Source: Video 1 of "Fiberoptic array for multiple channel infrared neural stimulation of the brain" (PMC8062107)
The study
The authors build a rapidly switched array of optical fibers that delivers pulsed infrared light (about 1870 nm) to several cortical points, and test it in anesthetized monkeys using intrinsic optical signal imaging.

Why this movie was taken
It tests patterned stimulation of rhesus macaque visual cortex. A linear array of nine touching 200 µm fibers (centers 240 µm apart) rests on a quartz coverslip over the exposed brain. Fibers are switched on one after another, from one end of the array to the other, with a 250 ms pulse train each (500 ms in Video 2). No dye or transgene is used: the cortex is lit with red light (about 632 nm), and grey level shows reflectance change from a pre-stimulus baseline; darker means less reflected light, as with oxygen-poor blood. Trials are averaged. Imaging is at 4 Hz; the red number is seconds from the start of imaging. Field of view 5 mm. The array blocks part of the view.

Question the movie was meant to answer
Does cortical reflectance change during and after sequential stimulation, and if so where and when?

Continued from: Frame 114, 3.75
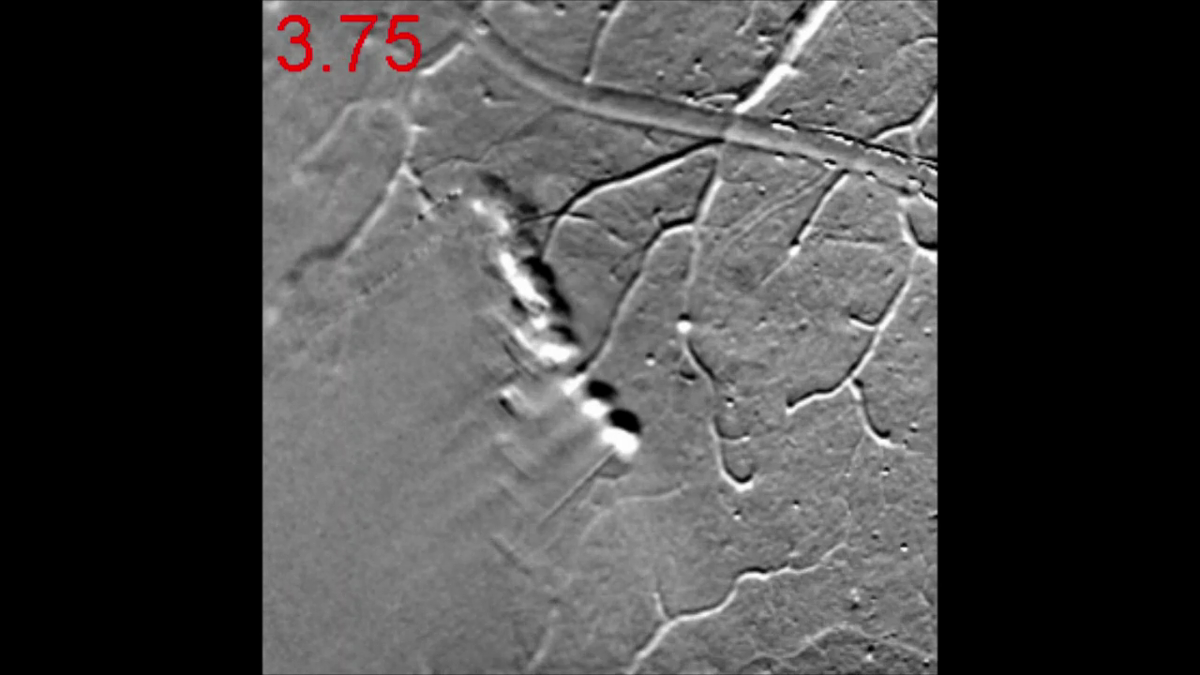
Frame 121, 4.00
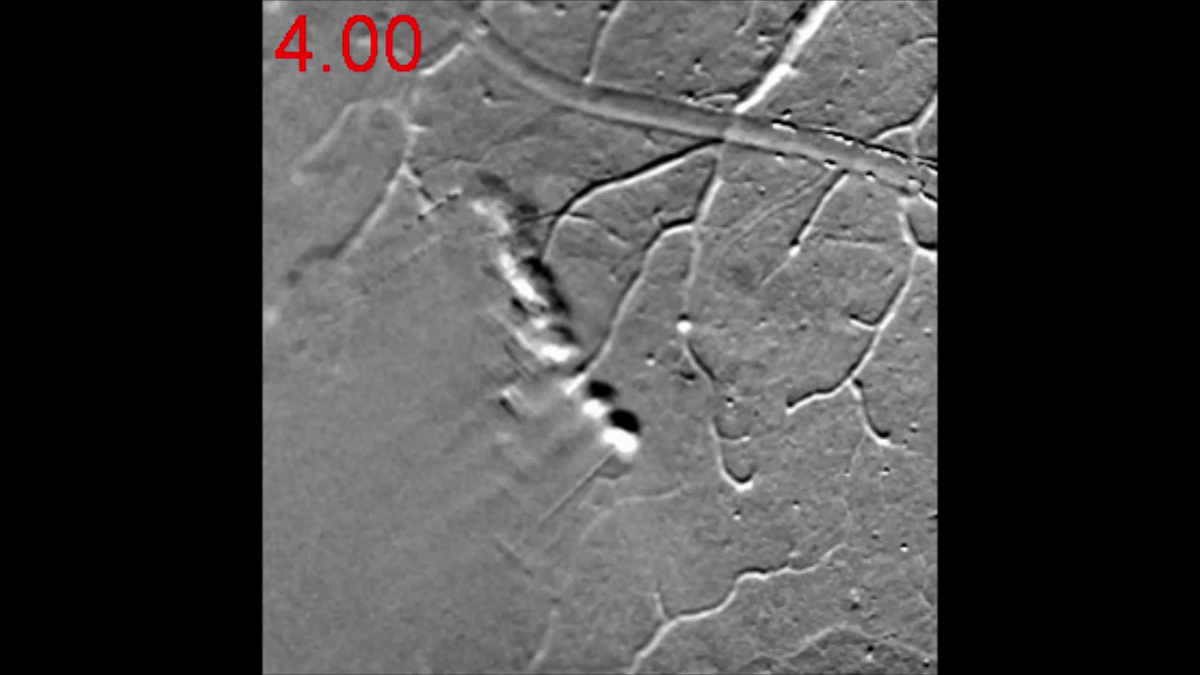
The cortex beside the upper and middle fibers approaches its starting reflectance, while the brain drifts further back toward its baseline position. The core above the upper branch has faded to about a quarter of its greatest depth, parenchyma between the fibers and the nearby branches lightens again, and the middle branch has lost its net darkness. Surface vessels and the spots at the lowest tips lose about another tenth of their one-sided contrast.

The dark and light strips against the upper and middle tips lose contrast together, which suits returning motion rather than a blood signal. The broad lightening beyond them has no such pairing, so deoxyhemoglobin or blood volume is probably still falling there as oxygenated blood replaces what the tissue used. The remote patch is weak and does not grow clearly.

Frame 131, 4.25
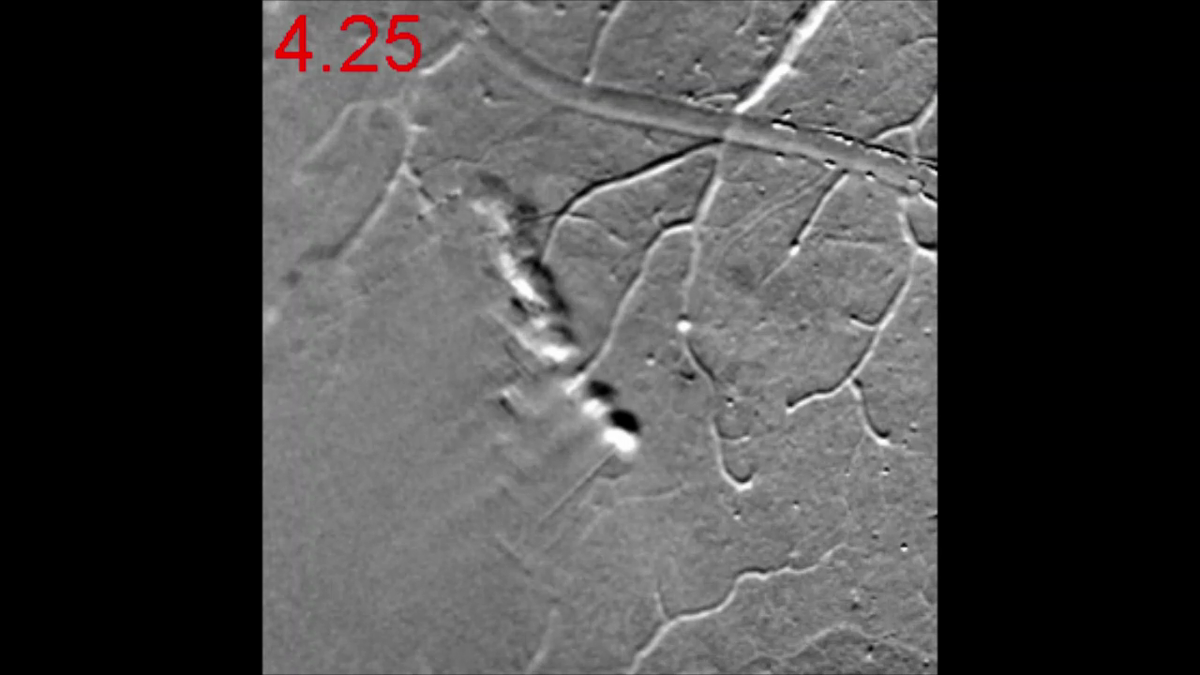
The cortex near the array has almost completed its recovery while the brain continues its slow return. Surface vessels lose a little more of their one-sided edges, including branches far from the fibers, and the spots at the fiber tips soften with them, so the tissue is probably sliding back as the lungs deflate. This return is slower than the outward swing, which took about half a second, and that asymmetry suits ventilation better than heartbeat.

Parenchyma between the two nearby branches is now only slightly dim, and the tissue above the upper branch keeps about a fifth of its greatest darkness, so some excess deoxyhemoglobin or blood volume may remain there. The middle branch turns slightly lighter than its surroundings, as a vein would if better-oxygenated blood were now draining from the stimulated cortex.

A weak dim patch also lies in parenchyma about 1.5 mm from the middle tips and darkens only marginally, too little to favour synaptic recruitment over vascular fluctuation or brain position.

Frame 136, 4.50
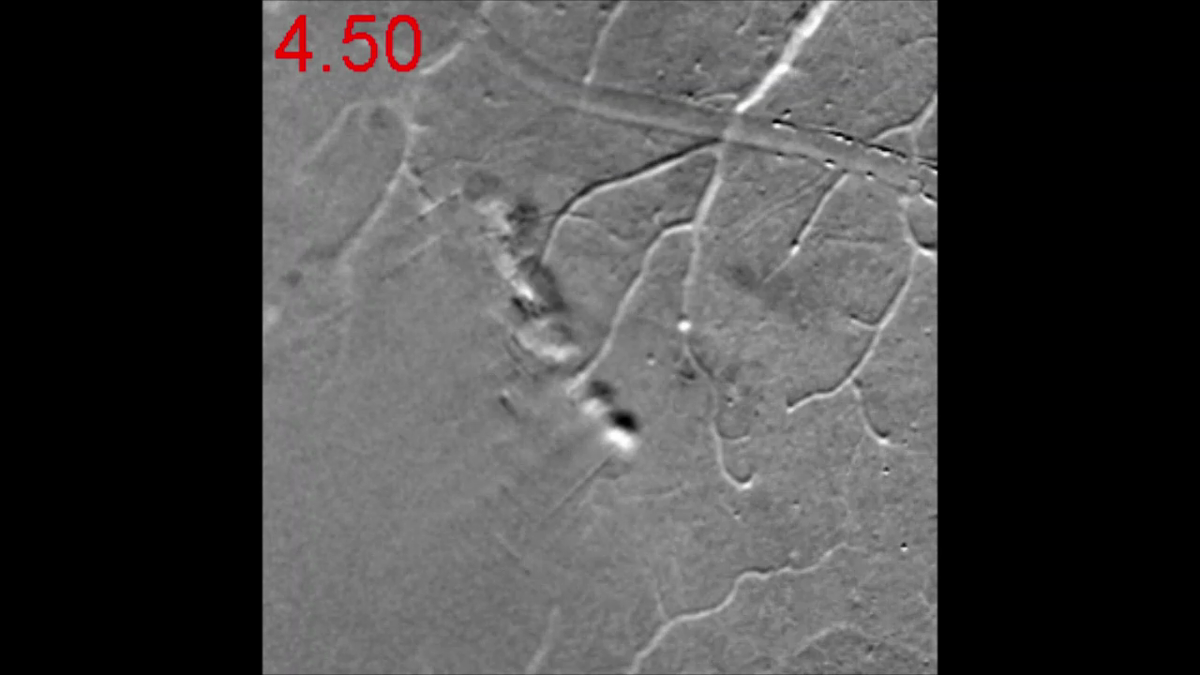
The cortex is moving more quickly back toward its baseline position, while a remote patch of tissue absorbs slightly more red light. Surface vessels lose about a quarter of their one-sided edge contrast, and the dark and light spots at the fiber tips fade together, as easing displacement would produce. This continues a return that has been under way since about 3.75 s.

The patch about 1.5 mm from the middle tips darkens, but parenchyma between those tips and the nearby branch does the opposite and is back at its starting reflectance. This separation argues against direct heating. Remote patches also emerged when displacement eased earlier, so brain position may unmask or create them. Deoxyhemoglobin or blood volume could be rising there through synaptic recruitment or a spontaneous vascular fluctuation.

The middle branch grows lighter, perhaps as better-oxygenated blood drains from the recovered cortex. Dim tissue remains against the uppermost tips, possibly a weak residual response, though motion there is not fully gone.

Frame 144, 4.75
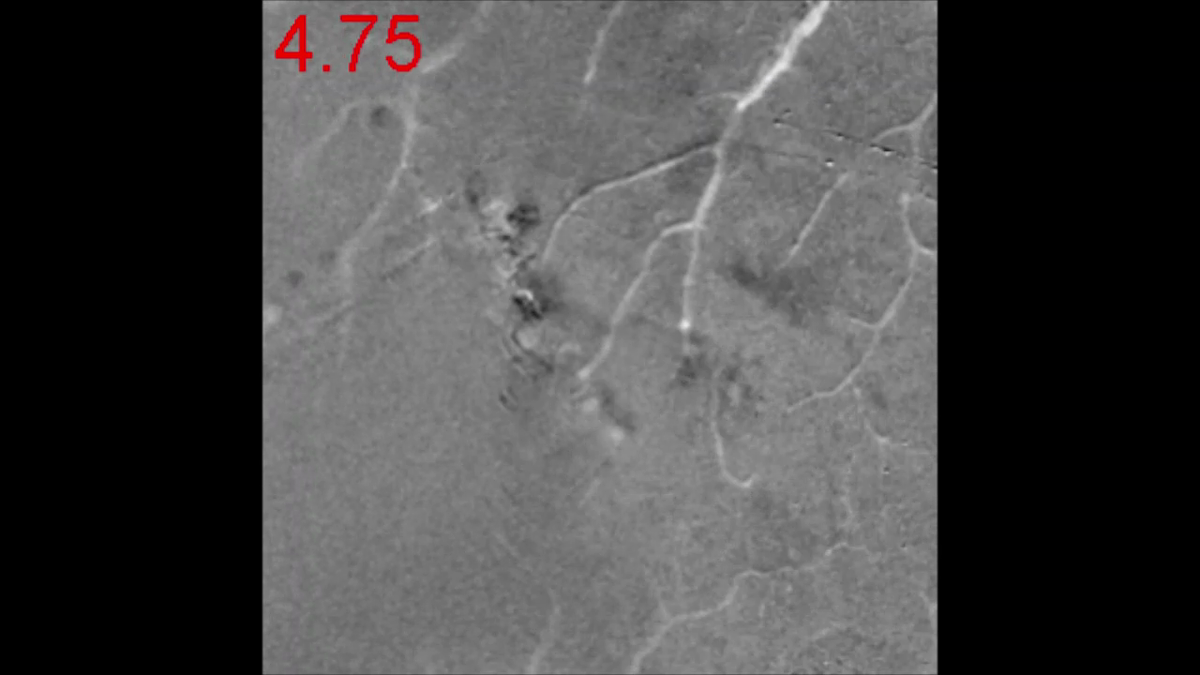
The cortex has returned almost to its baseline position, and tissue beside the middle and lower fibers now reflects as much red light as at the start, or slightly more. One-sided edges nearly vanish along most vessels, and the spots at the lowest tips collapse, so displacement no longer hides slower blood signals. Oxygenated blood has probably cleared the deoxyhemoglobin that built up there; only a dark remnant about a tenth of a millimetre wide stays against the middle tips, where tip contact and residual response cannot be separated.

The patch about 1.5 mm from the middle tips darkens and lengthens, while the spot about 0.7 mm away keeps its depth and only looks sharper. Both lie where they stood near 2.25 s, so brain position probably masked rather than created them. Raised deoxyhemoglobin or blood volume fits the distant patch, but recurrence cannot separate synaptic recruitment from shared vascular fluctuation.

The branching surface vessels stay light without dark partner edges, while the broad vessel crossing them almost disappears. The light vessels could be veins carrying more oxygenated blood, with the broad one an artery whose saturation changes little, but lower vessel volume is also possible.

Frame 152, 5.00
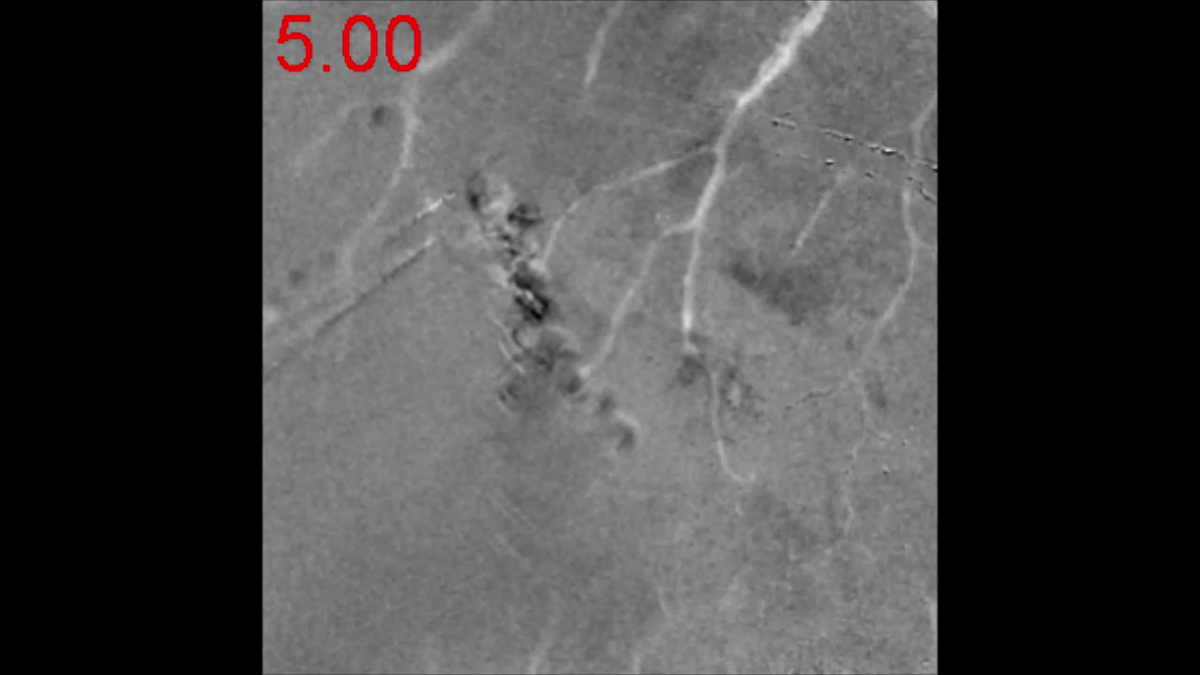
The brain has shifted again, probably along a different direction, while remote tissue keeps absorbing red light. Branches running across the cortex lose most of their edge contrast, and the lowest broad branch nearly vanishes. The steeper main trunk stays light, and so, more faintly, do the upper and middle branches across their width. Those three looked light or dark together with the cortex they border, so better-oxygenated blood draining through them, or less vessel volume, remains a better reading than brain position alone.

At the lowest tips light spots give way to dark ones, and the fiber shafts gain sharp edges, so the array is probably moving slightly too. New darkness at the tips is thus not good evidence of activation, and parenchyma just beyond them stays as light as at the start or lighter.

The patch about 1.5 mm away broadens slightly and persists through this shift, favouring raised deoxyhemoglobin or blood volume over displacement. Synaptic recruitment and spontaneous vascular fluctuation both remain possible.

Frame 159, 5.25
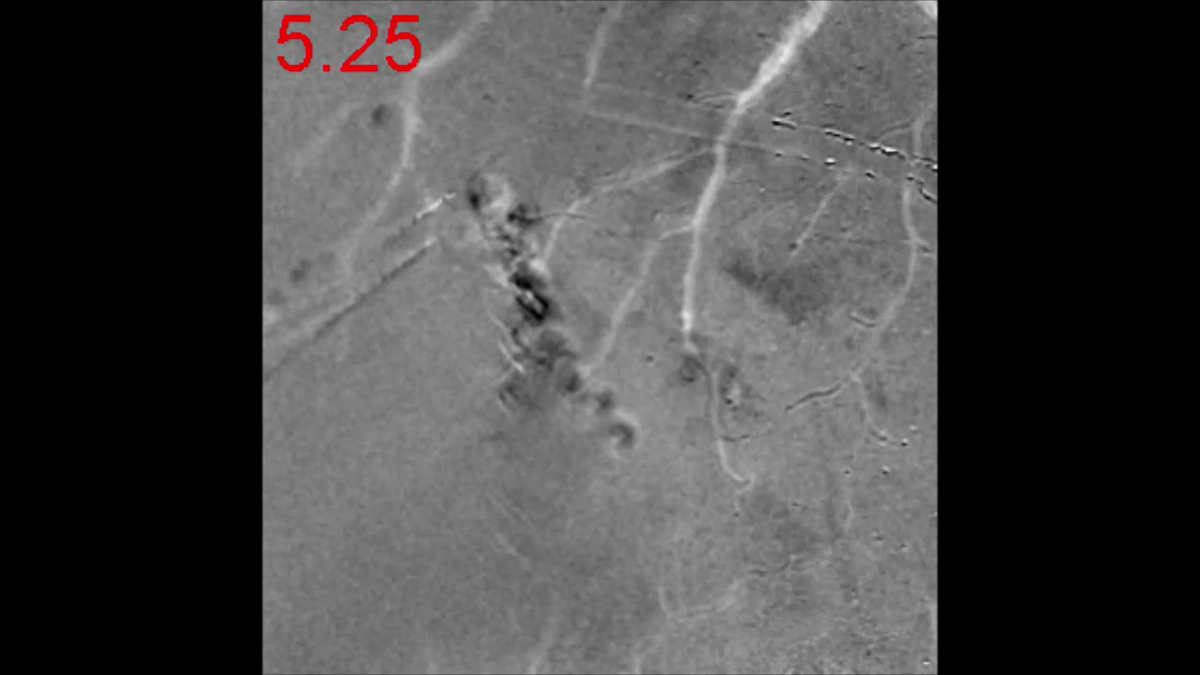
The brain is probably moving again, this time along the length of the main vessel trunk, while slower blood signals stay put. Fine vessels running across the cortex gain thin paired dark and light edges, including one beside the upper tips and several more than a millimetre away, whereas steep vessels barely change. Some of this crispness may come from reduced compression. The spots at the fiber tips and the shaft edges hardly alter, so tissue is probably sliding beneath a nearly still array.

The trunk and its steep branches remain light across their width without dark partner edges. More oxygenated blood or less vessel volume would explain this, but vessels on the far side of the array are light too, so it may be a field-wide fluctuation rather than local washout.

The remote patch keeps its shape and darkness through this second shift, strengthening the case for raised deoxyhemoglobin or blood volume without showing synaptic recruitment. No new dark area opens beside the fibers.

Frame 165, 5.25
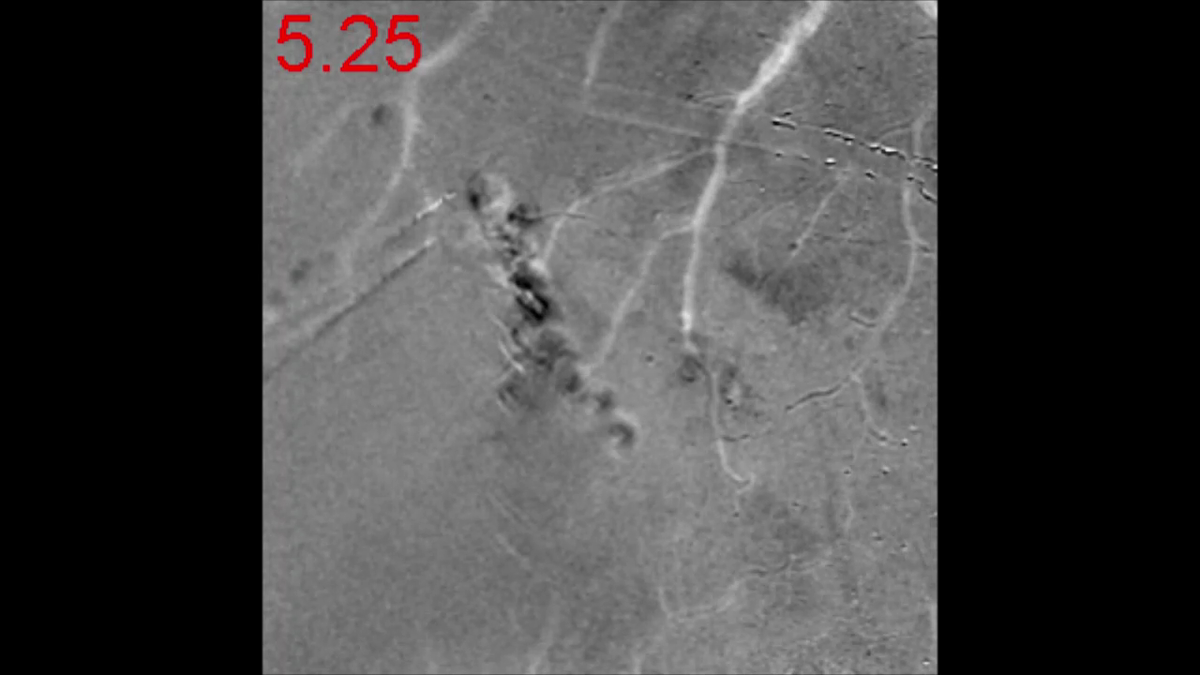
The cortex shows no change here, and because the clock stays at 5.25 this is the same quarter-second sample held on screen. The light trunk vessel, the remote dark patch and the tissue against the fiber tips all keep their contrast, so nothing new can be said about whether deoxyhemoglobin or blood volume is recovering, or about how long any response lasts.

The held view does qualify one earlier reading. The remote patch has a fairly sharp, angular lower border, whereas blood signals from capillary beds usually grade smoothly into surrounding tissue. I put its persistence through movement down to raised deoxyhemoglobin or blood volume too readily: a thin layer of fluid or blood beneath the coverslip could probably look similar. The patch therefore remains weak evidence for synaptic recruitment.

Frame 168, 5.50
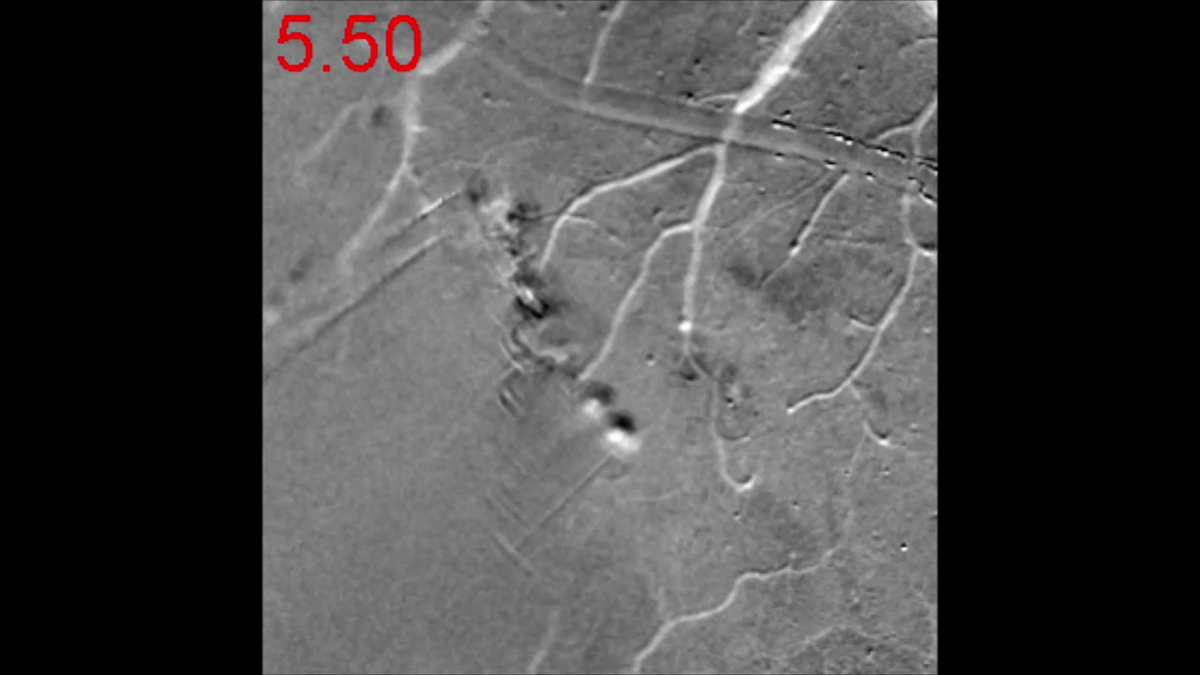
The brain has jumped to another position, probably with breathing or pulsation, and this overlies a slower change in its blood vessels. Strong dark-and-light pairs return at the lowest tips, and a fine branch far from the array flips from dark to light within one sample, too fast for washout of deoxyhemoglobin alone.

Yet the trunk and branches of several orientations, on both sides of the array, are now light across most of their width with only thin dark edges. Veins carrying more oxygenated blood could look this way. The broad vessel crossing them gains opposite edges but little net darkening or lightening, as an artery with nearly constant saturation would. Displacement could still exaggerate the light vessels, and the field-wide pattern does not single out stimulated cortex.

Tissue against the lower-middle tips loses much of its darkness, although a dim zone remains beside the middle fibers. The remote patch keeps its angular outline but does not strengthen, adding no support for synaptic recruitment.

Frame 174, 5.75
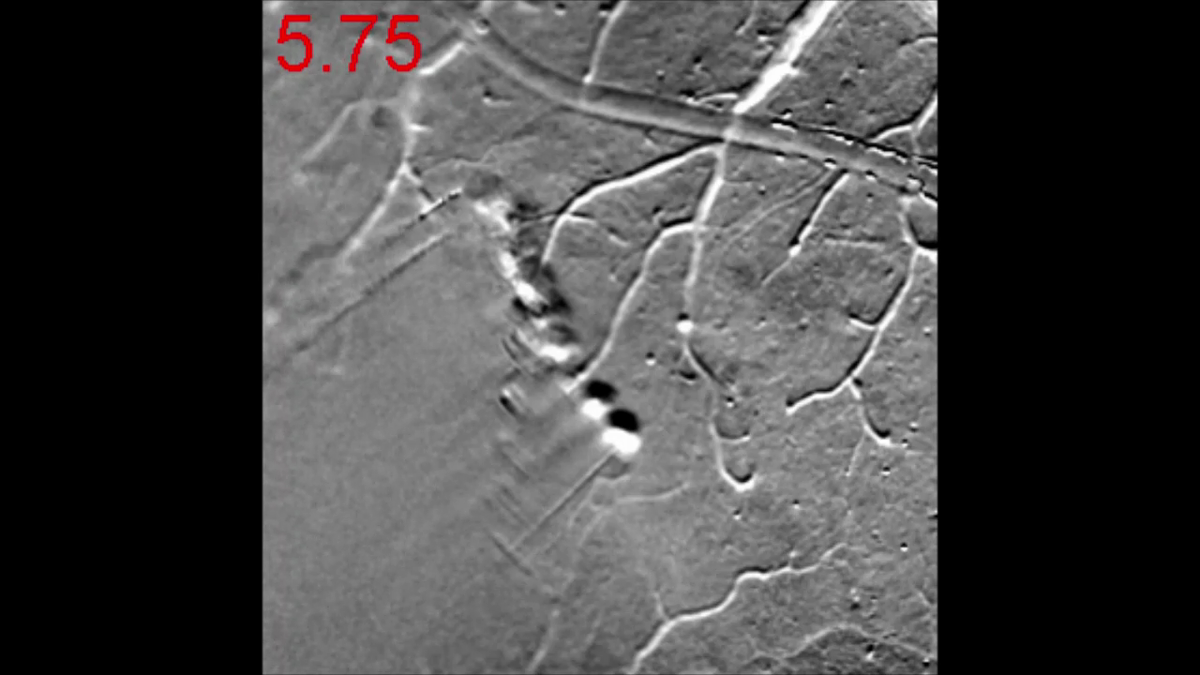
The brain is again swinging far from its baseline position, probably with the next ventilator breath. Vessels running across the cortex gain bold dark-and-light pairs, steep ones change less, and the spots at the fiber tips intensify together. Displacement was also strong near 0.75 and 3.25 s and small near 2.25 and 5.00 s, each time with a quick outward swing and a slower return, so a rhythm of about 2.5 s fits breathing better than heartbeat.

The patch about 1.5 mm away looks fainter among the bold vessel edges, but it loses only about a fifth of its depth and is darker than at 3.00 s, when the brain was similarly displaced. Breathing therefore modulates a slower darkening, which could come from deoxyhemoglobin, blood volume or a fluid film beneath the coverslip. It does not follow the fiber sequence, so synaptic recruitment has little support. Parenchyma beyond the broad crossing vessel, beside the trunk, is dimming as well, which again suggests a slow vascular change away from the array.

The upper and middle branches are lighter across their width than at 3.00 s, perhaps with better-oxygenated blood. Parenchyma beyond the middle tips is nearly uniform, close to its starting level.

